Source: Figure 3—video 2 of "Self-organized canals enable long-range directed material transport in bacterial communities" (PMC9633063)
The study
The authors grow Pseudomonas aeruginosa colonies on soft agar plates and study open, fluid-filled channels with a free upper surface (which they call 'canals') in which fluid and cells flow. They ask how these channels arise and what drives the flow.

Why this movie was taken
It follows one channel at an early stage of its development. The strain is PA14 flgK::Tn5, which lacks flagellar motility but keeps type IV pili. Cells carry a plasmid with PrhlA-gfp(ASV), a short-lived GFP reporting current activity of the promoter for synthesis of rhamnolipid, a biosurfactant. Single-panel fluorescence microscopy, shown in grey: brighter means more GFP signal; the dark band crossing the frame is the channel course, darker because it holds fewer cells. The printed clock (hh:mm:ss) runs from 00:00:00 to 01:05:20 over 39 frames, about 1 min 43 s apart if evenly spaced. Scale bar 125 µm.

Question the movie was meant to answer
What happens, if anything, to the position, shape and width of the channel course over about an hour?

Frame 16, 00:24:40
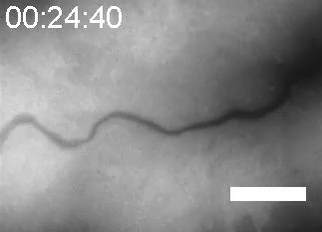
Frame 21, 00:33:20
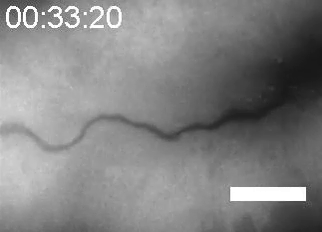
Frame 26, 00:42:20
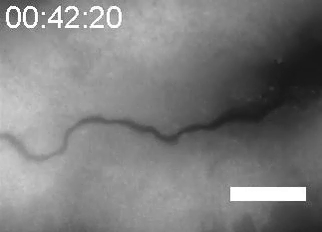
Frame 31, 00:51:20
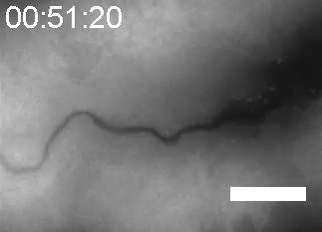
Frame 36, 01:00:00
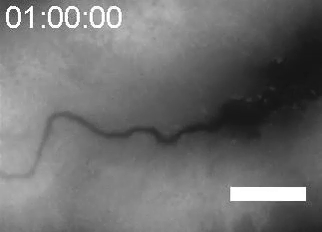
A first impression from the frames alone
Bends appear to become fixed progressively from the darker end toward the fainter end. Seen: in the first quarter hour kinks along most of the course move or vanish. From about 21–23 min the step-like bend near the darker end keeps its place and later becomes the broad cell-poor pool. From about 28–33 min the next trough is pinned. After about 54 min the younger trough and crest beyond it mainly grow in height with little travel, while only the outermost meander still translates. Inference: a switch from travelling bends to fixed, growing bends may spread along the channel, so a channel would mature into a stable path from its wide end. Bank stiffening, matrix deposition or falling flow could each do this.

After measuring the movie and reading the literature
One bacterial channel's bends lock upstream first
In the one bacterial stream that could be measured, sideways shifting stopped at the darker end after about 10-20 minutes and in mid-course after about 25-45 minutes, while the faint end was still moving when the movie ended.

The evidence against comes first. This is one channel. Of 7 bends followed, 3 hold position late and 4 keep travelling; only one is tracked from travelling to locked. A mid-left reach (x=65-125) that had slowed re-routed at 46-48 min and resumed moving at 2-3 µm/min. The younger trough, reported as deepening in place, still travels about 1.5 µm/min. A place-by-time interaction test stayed inside its null. No other movie tests bend locking. My apparent repeat in the second colony failed its control, because colony outside the corridor shows the same trend.

What remains is an order of arrest along this channel. In the first five minutes the whole course moves sideways, the dark end among the fastest (2.2-2.7 µm/min). By 42-49 min everything from x=150 to 270 moves about 0.1 µm/min, while the faint end moves 1-3.5. The five bins that stop below x=225 last exceed 0.8 µm/min at 45.8, 28.2, 21.0, 10.3 and 13.8 min going toward the dark end. A moving boundary describes this better than a simultaneous lock, a linear trend or a fixed gradient, although neighbouring points are correlated and the margin over the simultaneous lock is modest. The mid-course trough slows from about 2 to about 0.1 µm/min and then drifts with its banks. Dirt fixed in the image excludes stage drift.

The best reading is that this canal becomes fixed from its upstream end, flow direction being inferred. In one other colony the cleared zone lengthens toward the tip, which fits, but that is widening rather than locking. Cause is untested: flow, stiffness, matrix and depth were not measured. Mid-course locks while still narrow, so visible widening does not come first there, and flank brightness gives no common arrest threshold.

The source paper already reports that courses are unstable, then widen and become fixed, by flushing after shear banding. Its Figure 3C overlays show the right side coinciding first, but the passages read do not state the order. Figure 2, which uses the same reporter, shows no channel course. The searches found no report of directional canal fixation. What is left as new is a modest measured refinement from one channel: the order, the bend speeds, the re-routing, and locking before visible widening. More channels filmed for an hour or longer, with flow speed, would be needed to generalise it.

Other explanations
1. Simultaneous lock of the right-hand half, with scatter in timing: best version locks x>120 at 21 min, BIC -161 v. -177 for a moving boundary; the deciding data are a few correlated bins. About 20%.
2. Fixed gradient, right end always slower: BIC -84, and the right end was among the fastest reaches at 0-5 min. About 5%.
3. Bends pinned at chance local features, the order being coincidence: only 3 bends hold position in 1 channel, and the x=65-125 reach resumes. Cannot be excluded; about 15%. Needs more channels.
Causes, untested: bank stiffening or matrix deposition (about 20%). Flank brightness gives no common threshold: x 150-180 froze at about 146-150 grey while x 80-120 still moved at about 102-112, but bleaching and reporter activity confound grey level. Falling flow (about 10%): flow is not visible; the paper reports high speed over about 20 mm from the tip, and the dark end keeps widening.
4. Artefact (stage drift, tracker, uneven clock): dirt is fixed, real times are used, late pool values excluded. Under 5%.

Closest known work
Nearest, opened: PMC9633063 (source): same movie; unstable courses that widen and become fixed, attributed to shear banding and flushing. Left as new: the spatial order, bend speed before and after locking, the re-routing, and locking before visible widening in mid-course, all from one channel.
PMC5150243 (opened at passages): meandering gas path in a granular bed, a destabilising flow against a jammed medium; similar kind of flow path, not biological, no upstream-first arrest in the passages read.
PMC10327653 (opened): surfactant flow and tendrils in P. aeruginosa swarms; no match for channel, canal, meander or stream.
Not opened, abstract openings only: PMC4613199 (surface film flow in a B. subtilis swarm), PMC12646110 (wormhole channels propagating in fluid-driven grains); river-meander papers in checks concern bend migration in general.

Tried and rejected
First tracker failed at the right end. The second used a wrong bar width and mask, so its values were discarded. Additive-model interaction: inside its null. Flank brightness as predictor of arrest: no common threshold. First pool detector in Appendix video 3 found nothing; replaced by a colour ratio that follows the visible pool. The stability rank correlation there (rho 0.92) is withdrawn: a global disturbance near 20.4 h sets its left-hand times, before it the corridor has no ordered onset (8 of 15 bins reach the threshold, not in sequence), and the off-corridor control shows the same trend. Late values in the pool rejected. Video 1 is too short (6 s) to be an unstable-stream control.

